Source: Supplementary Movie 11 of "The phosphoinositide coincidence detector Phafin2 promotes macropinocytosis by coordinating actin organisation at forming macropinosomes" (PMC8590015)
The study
The authors use live imaging of cultured human cells to ask what the PH and FYVE domain protein Phafin2 does in macropinocytosis, the uptake of extracellular fluid into large vesicles that form from membrane ruffles.

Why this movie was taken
It is part of a set following individual macropinosomes in wild-type and Phafin2 knockout cells; this one shows the knockout. The cells are hTERT-RPE1 retinal pigment epithelial cells lacking Phafin2, stimulated with hepatocyte growth factor (HGF) to induce macropinocytosis. They stably express MyrPalm-mCherry (red), a plasma membrane marker that the authors use to find cup-shaped, forming macropinosomes, and mNeonGreen-2xFYVE (green), a probe for the lipid PtdIns3P that they use as the sign of endosomal identity. Overlap appears yellow. There is a single panel, a small cropped region, deconvolved, with a printed clock running from 0 to 100 s, one image every 5 s. No scale bar is visible.

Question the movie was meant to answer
What becomes of a forming macropinosome in a cell without Phafin2, and does it acquire the PtdIns3P probe during the period filmed?

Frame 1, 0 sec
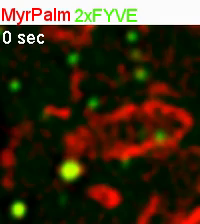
HGF drives this RPE1 cell to push actin-supported membrane ruffles outward. Where the ruffles curl and fold together, they form a cup that can trap extracellular fluid and, once its rim fuses, pinch off as a macropinosome. In other work, a new macropinosome sheds its plasma membrane identity and moves inward through the cortical actin, while the lipid kinase Vps34 makes PtdIns3P on its surface, turning it into an early endosome that can fuse with others. This cell lacks Phafin2, so the test is whether a cup still completes that passage and recruits 2xFYVE.

At the start, the cell has built a large, elongated cup: MyrPalm outlines thick, uneven walls around a paler interior, as expected of folded ruffles not yet smoothed into a round vesicle. One optical view cannot show whether the rim is still open. The walls carry no continuous 2xFYVE coat, so the cup still has plasma membrane character. Small 2xFYVE-positive endosomes lie scattered around it, one overlapping its wall, perhaps just above or below it. Two larger, brighter compartments carry both markers and are probably endosomes containing internalised membrane. This cell therefore still makes PtdIns3P without Phafin2, and the probe can report its arrival on the cup.

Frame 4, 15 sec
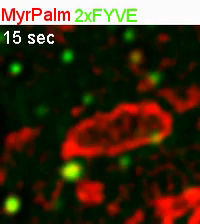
The cup is consolidating into a more vesicle-like compartment, so the knockout cell can still carry out this early reshaping without Phafin2. By 5 s, its broken, folded walls have mostly joined into one MyrPalm outline that is still hazy toward the pointed end; by 10 s the outline is firm all the way round, and the ragged membrane at that end has become part of it. This fits ruffle folds merging and the rim closing, but a continuous outline in one optical view does not prove scission. Most of this change is quick; afterwards the compartment shifts slightly and stays elongated and angular rather than rounding up, probably because cortical actin or remaining membrane connections still constrain it.

The walls remain rich in MyrPalm and lack a 2xFYVE coat, so endosomal identity has not arrived. One small 2xFYVE-positive endosome stays at the wall without its signal spreading along it, which argues for apposition or overlap in depth rather than fusion. The larger double-positive endosome meets the pointed end at 5–10 s yet is still distinct at 15 s, so contact has not led to visible merging.

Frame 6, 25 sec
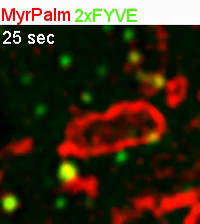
The forming macropinosome is still being reshaped rather than maturing: its membrane keeps deforming, but it has not taken on endosomal identity. Its broad end smooths into a rounded curve, while a shallow shoulder in one long wall becomes a clear indentation by 25 s and the opposite end narrows to a dense MyrPalm knob. This unevenness suggests that local forces, probably cortical actin, or a remaining membrane connection at the knob still bend a floppy compartment. The knob could equally be leftover folded membrane, so scission remains unresolved.

MyrPalm stays strong around the wall, and 2xFYVE does not spread along it. The small endosome remains at the wall, but the macropinosome slides lengthwise past it: it shifts about as little as unattached endosomes nearby, which favours simple proximity or overlap in depth over tethering. Another comes up against the long wall by 25 s, and the large double-positive endosome stays separate beside the knob. Nearby, an open membrane fold gives way to a compact, ring-like profile, so ruffling continues without Phafin2, although the fold may simply have shifted in depth.

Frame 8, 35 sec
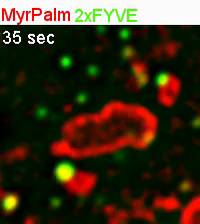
The cell is moving and bending the forming macropinosome, but still not converting it. The whole compartment advances knob-first, and the small ring-like membrane profile beside it moves a similar distance the same way, while some endosomes barely move. That fits a shared drag on newly folded membrane, probably from flowing cortical actin. The knob now projects from a pinched base, and a hollow forms in the opposite long wall by 35 s, so the compartment is pulled or squeezed unevenly rather than rounding under its own tension. A residual membrane connection at the knob remains possible.

MyrPalm stays strong and 2xFYVE still forms no coat. The small endosome at the wall shifts in the direction the macropinosome moves but still slips toward its trailing end, and some unattached endosomes shift as far, so tethering is not shown. The endosome that came up to the long wall dims without the probe appearing there, so it probably left the focal plane rather than fused. Another 2xFYVE-positive endosome now overlaps the ring-like profile's edge, again without its signal spreading.

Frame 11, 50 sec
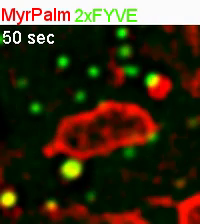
The forming macropinosome keeps its plasma membrane character while force still stretches it lengthwise. It creeps on knob-first, and by 50 s the knob sits on a narrow neck. At the opposite end, a fine MyrPalm spike appears at 45 s and is shorter at 50 s. These could be residual membrane connections or thin tubules drawn out by drag, so scission remains unproven.

A second MyrPalm structure is lost beside it. A small ring-like profile had moved toward the large double-positive endosome since the start and touched it by 25 s, filling in and changing shape; between 35 and 40 s it disappears, leaving no label behind, while the endosome it touched stays bright. It may be a small cup or fold that flattened back into the surface, though a drop out of the focal plane would look alike.

2xFYVE still does not coat the macropinosome's wall; it only gains a faint spot at the shoulder. The small endosome at the wall ends up at its outer edge as the compartment moves past, arguing against stable tethering. By contrast, the endosome on the other ring-like profile travels with it for 15 s as that profile rounds and its hollow disappears. Its signal stays confined, favouring docking without fusion. The large double-positive endosome now reaches the macropinosome's wall but remains distinct.

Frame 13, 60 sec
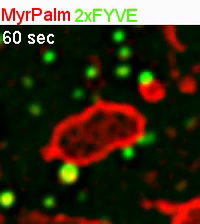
The forming macropinosome is now relaxing into a shorter, plumper compartment, yet it keeps its plasma membrane identity. Its trailing end draws in faster than the knob advances, the fine spike there is gone by 55 s, and the knob's neck looks broader. The pull that stretched it has probably eased, letting membrane tension smooth the wall. The persistent knob leaves scission unproven.

MyrPalm remains strong and 2xFYVE forms no coat, although PtdIns3P-positive endosomes now touch the wall at several places. The one at the trailing end elongates with its tip on the membrane, another brightens against the long wall, and the large double-positive endosome stays pressed beside the knob. The shoulder draws into a small point toward its faint 2xFYVE spot, perhaps a tethered endosome tugging membrane. Contact is thus available, but no visible fusion follows.

The neighbouring profile's hollow reappears, so its earlier loss was probably a focus change; its endosome still travels with it, supporting docking.

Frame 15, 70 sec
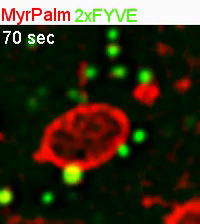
The forming macropinosome now rounds up markedly, but its change in shape still isn't matched by a change in identity. The hollow in its long wall first deepens into a sharp notch at 65 s, then disappears by 70 s, leaving a smooth, broad oval. The outline becomes about a tenth shorter and a tenth wider while its cross-section grows only about 2%, so the compartment redistributes its contents rather than visibly swelling. A brief local squeeze followed by release, probably of cortical actin, would let membrane tension pull a floppy wall smooth. The knob persists, so rounding doesn't prove scission.

MyrPalm remains strong around the wall, with no 2xFYVE coat. The endosome that had touched the trailing end becomes round and separate by 65 s, leaving no detectable probe behind: transient contact rather than full fusion. The small point at the shoulder also vanishes, so any tug there was short-lived. The large double-positive endosome stays in contact while the macropinosome slides past it, yet remains distinct. The neighbouring profile loses its hollow again; its endosome stays in contact but no longer travels with it, since the profile slides along beneath, so a firm tether is less likely.

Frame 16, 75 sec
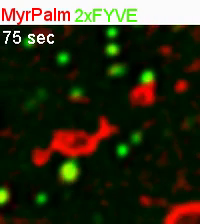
The forming macropinosome abruptly collapses without having become an endosome. Within 5 s its broad oval shrinks to a small, thick-walled remnant with a narrow lumen; the knob now sits on a thin neck, and a forked strand of MyrPalm-positive membrane trails from the opposite end. Such rapid emptying is hard to explain by gradual osmotic shrinkage. The compartment probably opened to the outside, either by fusing back with the plasma membrane or because its rim never sealed, and surrounding actin may have squeezed it. A tilt or drop out of focus could exaggerate the loss, but neighbouring endosomes and another large MyrPalm ring stay sharp, arguing against a general focus shift. The rounding at 70 s was therefore not stable maturation.

The remnant stays rich in MyrPalm and lacks 2xFYVE. The small endosome at the trailing wall stays behind as the membrane withdraws, and the large double-positive endosome persists, with only a faint bridge to it: neither absorbed the macropinosome.

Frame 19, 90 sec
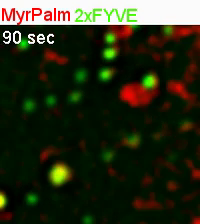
The failed macropinosome is now dismantled, and its membrane disappears without ever becoming an endosome. By 80 s the lumen has gone, leaving a flattened MyrPalm-positive strand tied to the knob by a thin tether. The strand shortens and thins by 85 s, and only a faint scrap remains near the knob end at 90 s. This progressive loss fits a compartment that has emptied and is being drawn back into the plasma membrane, where its MyrPalm would spread out. The last membrane lingering near the knob makes that a plausible connection site. Sinking out of focus remains possible: the large MyrPalm ring I used as a focus check also leaves view, though nearby endosomes stay visible.

No 2xFYVE appears on the strand or scrap, and the large double-positive endosome remains a separate body, with no clear absorption of the remnant. The neighbouring profile survives and broadens into a lobed mass, so not every fold collapses together. It keeps sliding beneath its endosome, which stays almost still and now sits over the profile's other end. This looks more like loose contact than firm docking, and the endosome's signal still does not spread.

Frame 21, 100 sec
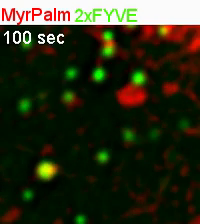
The cell ends the filmed period without turning this compartment into an endosome. Only a small MyrPalm patch lingers where the last scrap lay, fading at 95 s and still dim at 100 s; it has no lumen and no 2xFYVE coat, and may be leftover membrane or an unrelated surface fold. The absence of recovery strengthens the case for lasting collapse, most likely return to the plasma membrane, although one optical view cannot prove that route.

The cell's endosomes remain 2xFYVE-positive, so lost PtdIns3P production or probe failure cannot explain the missing coat. The neighbouring MyrPalm-rich profile hardly changes size and ends as a compact, nearly filled body. The endosome against it moves faster than the profile, sliding back along its edge, and its signal stays confined; this profile too shows no conversion.

Without Phafin2, this cup could enclose space and briefly round up, but failed before acquiring endosomal identity. Phafin2 probably helps nascent macropinosomes survive that vulnerable stage, perhaps by easing cortical actin constraint. Actin is unlabelled here, and one event needs wild-type and rescue comparisons.

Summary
HGF makes this Phafin2-deficient RPE1 cell fold its plasma membrane into cups that can trap fluid. In other work, a sealed macropinosome moves inward through cortical actin, gains PtdIns3P and becomes an endosome. Here, a ragged, elongated cup at 0 s joins into a continuous MyrPalm outline over 5–10 s. Through 25–50 s it is indented, drawn into a knob and stretched, probably by cortical actin or a remaining membrane connection. It relaxes by 60 s and rounds into a broad oval at 70 s with little change in cross-section. Within the next 5 s it collapses to a small, thick-walled remnant about a third of that area, whose lumen is gone by 80 s. Only a scrap remains at 90 s and a dim patch at 100 s. 2xFYVE-positive endosomes touch the compartment repeatedly, yet their probe never spreads along its wall. The compartment most likely returned to the plasma membrane, through refusion or because it never sealed. In macrophages with PI3-kinase blocked, cups that look closed, even spherical, also retract into the surface (PMC8355319), so a rounded outline alone does not show sealing.

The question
This forming macropinosome collapses and does not acquire a 2xFYVE coat during the 100 s filmed. Its wall stays at background probe level from 0 to 70 s, as does the remnant from 75 s, while neighbouring endosomes label brightly throughout, showing that the cell makes PtdIns3P and the probe works. The wild-type movie of the same set gives the scale: there a lobed macropinosome rounds by 70 s, carries a faint continuous coat by 75 s and a clear one by 100 s. The knockout compartment rounds and then fails at about the stage when that coat first appears, so the movie shows loss before conversion, not a surviving vesicle that cannot convert. It answers the fate question only partly: one optical view cannot prove scission, refusion or complete exclusion of focal drift. One knockout and one wild-type event cannot show that Phafin2 loss caused the failure; counts and rescue are needed.

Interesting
The knob is evident by 25 s and persists to collapse, and the last membrane lingers near it. In the wild-type movie the narrow lobe is gone once the macropinosome rounds. The knob may mark an unsealed neck or a site of return to the surface. Confidence is moderate for persistence, low for function. Pulsing and washing out an impermeant dye, or switching external pH with a surface pHluorin, would test continuity with the outside.

The macropinosome relaxes and rounds just before collapsing, without marked swelling at that step. A brief release of cortical force, followed by opening or a new squeeze, would fit. The sequence is fairly certain; its cause is not. Fast volumetric imaging with an actin probe and acute actomyosin inhibition could separate these.

A second, smaller MyrPalm profile near the large double-positive endosome also vanishes within 5 s, between 35 and 40 s, leaving no label. It may be another failed cup or only a fold leaving focus. Confidence is high for the loss, low for its meaning. Counting such losses in volumes of wild-type, knockout and rescued cells would tell.

One endosome stays in contact with the other neighbouring profile from about 35 to 100 s without spreading its signal. It travels with the profile until about 60 s, then the profile slides beneath it. This suggests loose contact more than stalled docking. Confidence is low for a Phafin2 effect. Labelling Rab5 and EEA1 and comparing contact times in wild-type, knockout and rescued cells would test it.

